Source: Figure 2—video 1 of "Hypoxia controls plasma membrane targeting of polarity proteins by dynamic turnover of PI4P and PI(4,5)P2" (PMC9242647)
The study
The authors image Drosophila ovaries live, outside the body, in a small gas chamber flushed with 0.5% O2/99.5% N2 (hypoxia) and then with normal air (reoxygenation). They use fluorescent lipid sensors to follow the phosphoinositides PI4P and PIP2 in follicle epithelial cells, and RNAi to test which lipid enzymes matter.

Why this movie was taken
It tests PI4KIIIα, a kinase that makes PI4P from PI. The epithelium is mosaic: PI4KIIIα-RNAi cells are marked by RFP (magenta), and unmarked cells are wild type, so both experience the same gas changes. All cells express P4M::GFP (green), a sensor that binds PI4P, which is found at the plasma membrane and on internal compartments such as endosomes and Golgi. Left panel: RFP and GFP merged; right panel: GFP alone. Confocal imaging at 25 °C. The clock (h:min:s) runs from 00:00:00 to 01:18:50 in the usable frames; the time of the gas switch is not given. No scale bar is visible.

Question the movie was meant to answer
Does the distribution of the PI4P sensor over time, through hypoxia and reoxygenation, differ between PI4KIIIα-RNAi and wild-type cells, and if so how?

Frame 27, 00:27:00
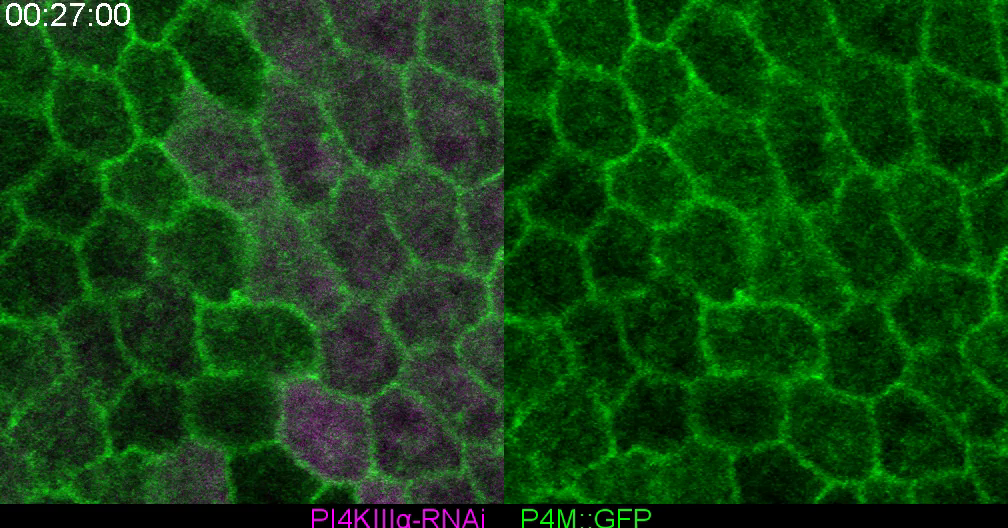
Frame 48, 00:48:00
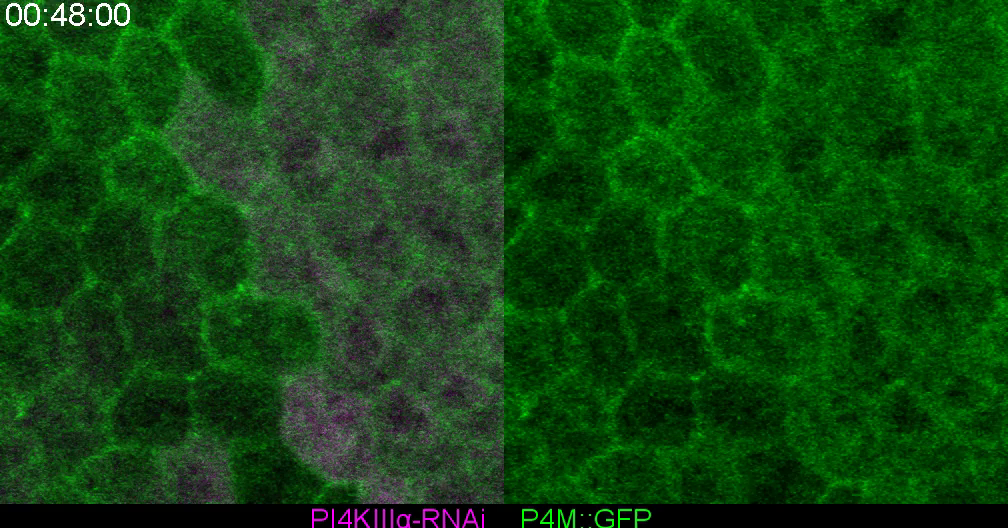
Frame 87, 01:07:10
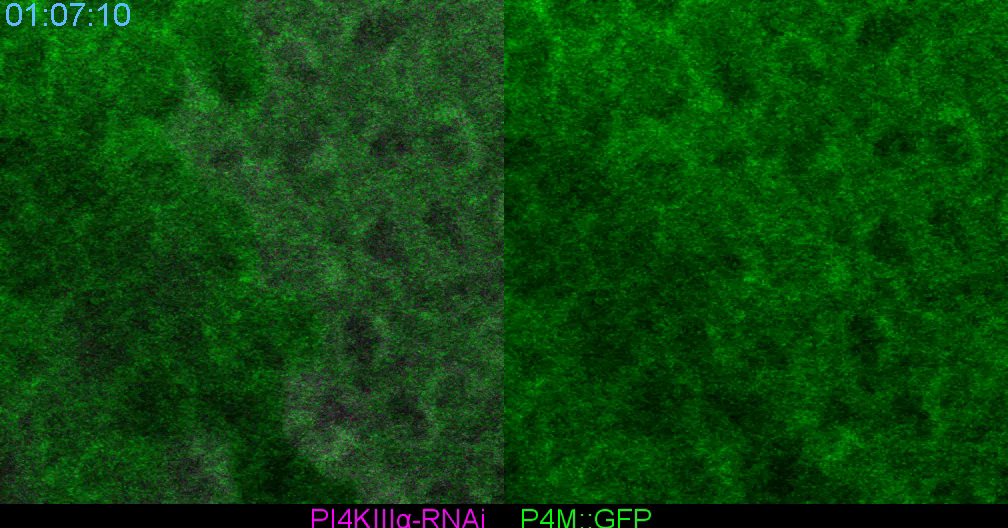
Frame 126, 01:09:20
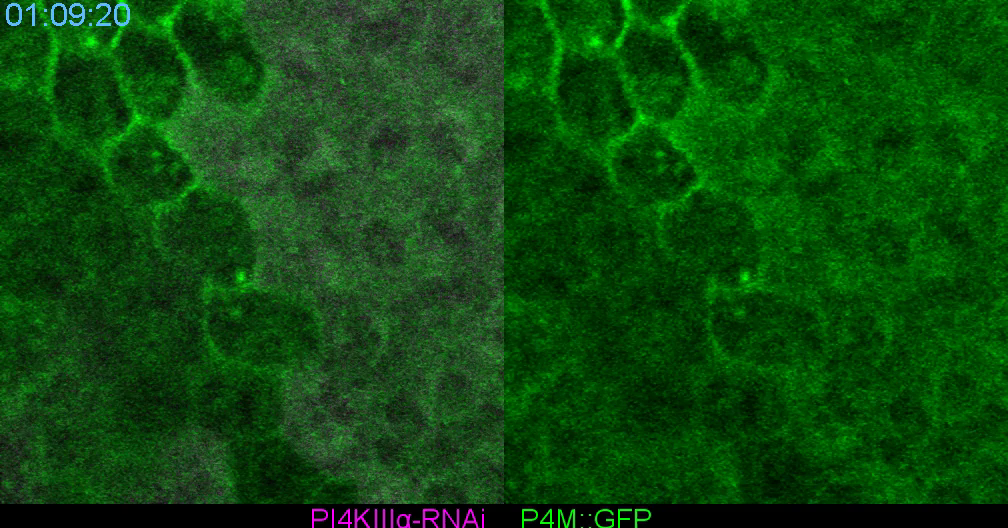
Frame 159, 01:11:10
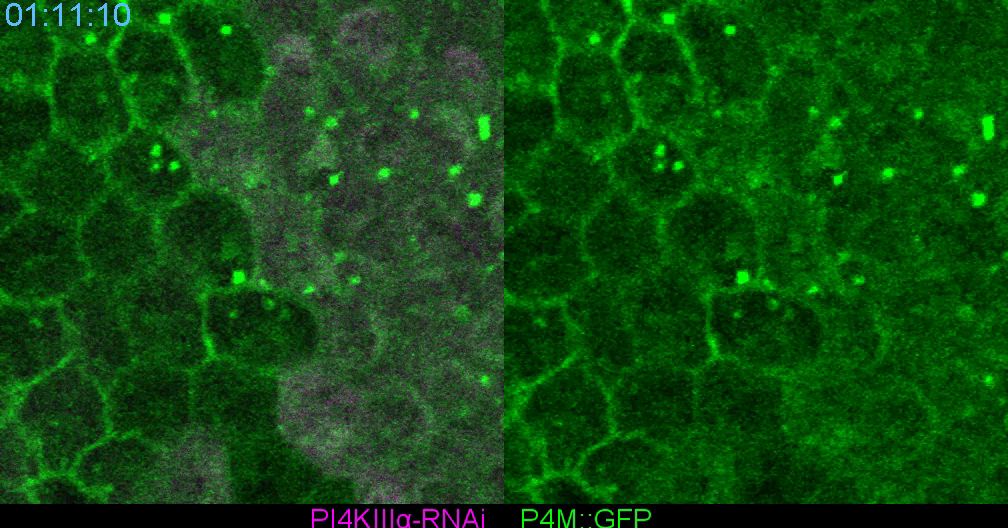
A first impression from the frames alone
The wild-type cells that keep membrane PI4P longest seem to be the ones that rebuild it first, and they lie along the knockdown clone. Seen: around 00:48 to 00:51 the clearest remaining P4M outlines belong to the chain of unmarked cells beside the clone. By 01:09:50 nearly the same chain has regained outlines, while unmarked cells farther away lag until about 01:10:30 to 01:11:10. The notes report each half but do not link them. Inference: these cells may have a larger energy reserve or lower PI4P consumption, they may be spared oxygen demand by knockdown neighbours (a non-autonomous effect), or they may simply lie at the best oxygenated or best focused part of the curved surface. A simple gas front would predict first out, first in, not last out, first in.

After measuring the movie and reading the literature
Last-out cells are not the first back
Normal fly ovary cells regain a membrane lipid signal at very different times when air returns, but in this movie the six earliest did not keep it longer than the others during oxygen loss; they carry more of the fluorescent sensor, so their fading outlines looked stronger.

When oxygen is removed, follicle cells slowly lose a PI4P sensor from the plasma membrane; when air returns they regain it. The first reader proposed that wild-type cells holding on longest recover first, and that they line the knockdown clone.

The test this needs, per-cell loss against recovery, came out against it. Of the 6 earliest-recovering cells, 2 are among the 6 latest-losing; chance gives 2.1. Across 17 cells rho is +0.24 (interval -0.35 to 0.75) where a negative value was predicted; fitted curves give -0.17. Loss times are repeatable between halves of each cell's pixels (rho 0.79), so this is not just noise, though hypoxia was sampled only every 3 min and a weak link remains possible.

What is seen? Recovery is truly staggered: 6 of 17 cells return at 110-190 s and 11 at 250-350 s. Loss is not: all 17 pass half-loss at about 38-45 min. The early cells carry more sensor (74 vs 52 grey levels), so their rims are brighter at 45-51 min (93 vs 74) without lasting longer. That probably produced the impression; this last step is inference.

The clone claim is mixed. In favour, 5 of 7 clone-touching cells are early against 1 of 10 others (p=0.035). Against, the touching cells p and q recover at 300 and 350 s, median times do not differ (p=0.19 and 0.56), and no border effect is left once sensor level is allowed for. In the PIP2 movie with the same knockdown, 12 touching cells recover later than 5 others (p=0.058). Without any clone, recovery still sweeps in from one side. Neutral clones, the decisive control, were not among the movies opened.

In the two other movies scored, the link was absent: -0.30 (p=0.20, n=20) and -0.14 (p=0.59, n=17). One readout in the clone-free movie did favour it (-0.52, p=0.018), but the combined score vanishes once position is removed. Early recovery goes with sensor level here (rho -0.93 and -0.81) even after position, yet weakens or reverses in the other two movies, so I claim it for these 17 cells only.

The paper's Figures 1A and 2A already show staggered recovery but plot pooled means, and its HEK293 text describes uniform ATP fall with asynchronous recovery. The cause of the stagger, perhaps local reoxygenation or energy recovery, is untested here: neither oxygen nor ATP was measured in these cells.

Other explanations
A. Clone spares oxygen for wild-type neighbours. For: 5 of 7 touching cells early vs 1 of 10 others, p=0.035, one field, with touching cells partly the brighter ones. Against: p and q late; no border effect left after GFP level (rho -0.10, p=0.71); touching cells lose signal no later, perhaps earlier; Fig2-video2 border cells later (p=0.058). The needed tests (neutral clones, other clone positions with this sensor) were not available among the movies opened. About 7%.
B. One cell-intrinsic trait (energy reserve, low consumption) sets both times. Predicts a strong negative correlation; observed +0.24, interval -0.35 to 0.75. About 5%. No ATP reading in these cells.
C. Last out, first in as a weak effect of tissue position. For: Fig1-video1 cytosol readout -0.52, lost after position correction. Main movie shows none. About 10%.
D. More sensor itself speeds apparent recovery. For: rho -0.93 here. Against: +0.64 in Fig2-video2 (different sensor), partial -0.22 in Fig1-video1. Not general.
E. Focus or depth. Dispersed red is near-uniform in most knockdown cells (42-50) and ratios are within-cell, against focus as the sole cause; depth may set oxygen supply and cannot be tested in one plane.
F. Siblings sharing cytoplasm through somatic ring canals. Fits similar GFP and timing in neighbours; bridges not visible; untested.

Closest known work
PMC9242647 (opened, the source and the only paper opened): reversible PI4P loss, pooled kinetics, staggered recovery visible in Figs 1A and 2A; uniform ATP fall and asynchronous ATP recovery in HEK293. Same: together out, staggered in. What is left: per-cell follicle timings showing no detectable loss-recovery link, a refinement rather than a discovery. PMC2631599 (not opened, abstract only): follicle-cell gap junctions; no hypoxia. PMC12259129 (not opened, abstract only): ring canals buffering ER stress in larval fat body. Searches gave no cell-by-cell order of phosphoinositide loss and recovery.

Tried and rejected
First script ran out of memory, rerun in a check. Red-only registration disagreed with green-based; sequential combined alignment was used and checked by overlay. Faint red as hidden knockdown: no relation to recovery (rho -0.01, p=0.97). Cytosol-drop recovery failed for j and k, so the membrane index is the main readout. Knockdown recovery times not used (readout failed for several). Uncleaned Fig2-video2 cytosol-loss vs recovery was -0.49, p=0.025, in favour of the claim; it fell to -0.26, p=0.32 after dropping cells with discordant recovery readouts, a choice made after seeing the data. Logistic fits gave implausible early times for p and q (33.1 min), against 42.2 and 40.0 min by half-time, so the touching-cells-lose-earlier result is not relied on. Fig3-video1 scores discarded. Many correlations were tested without correction.

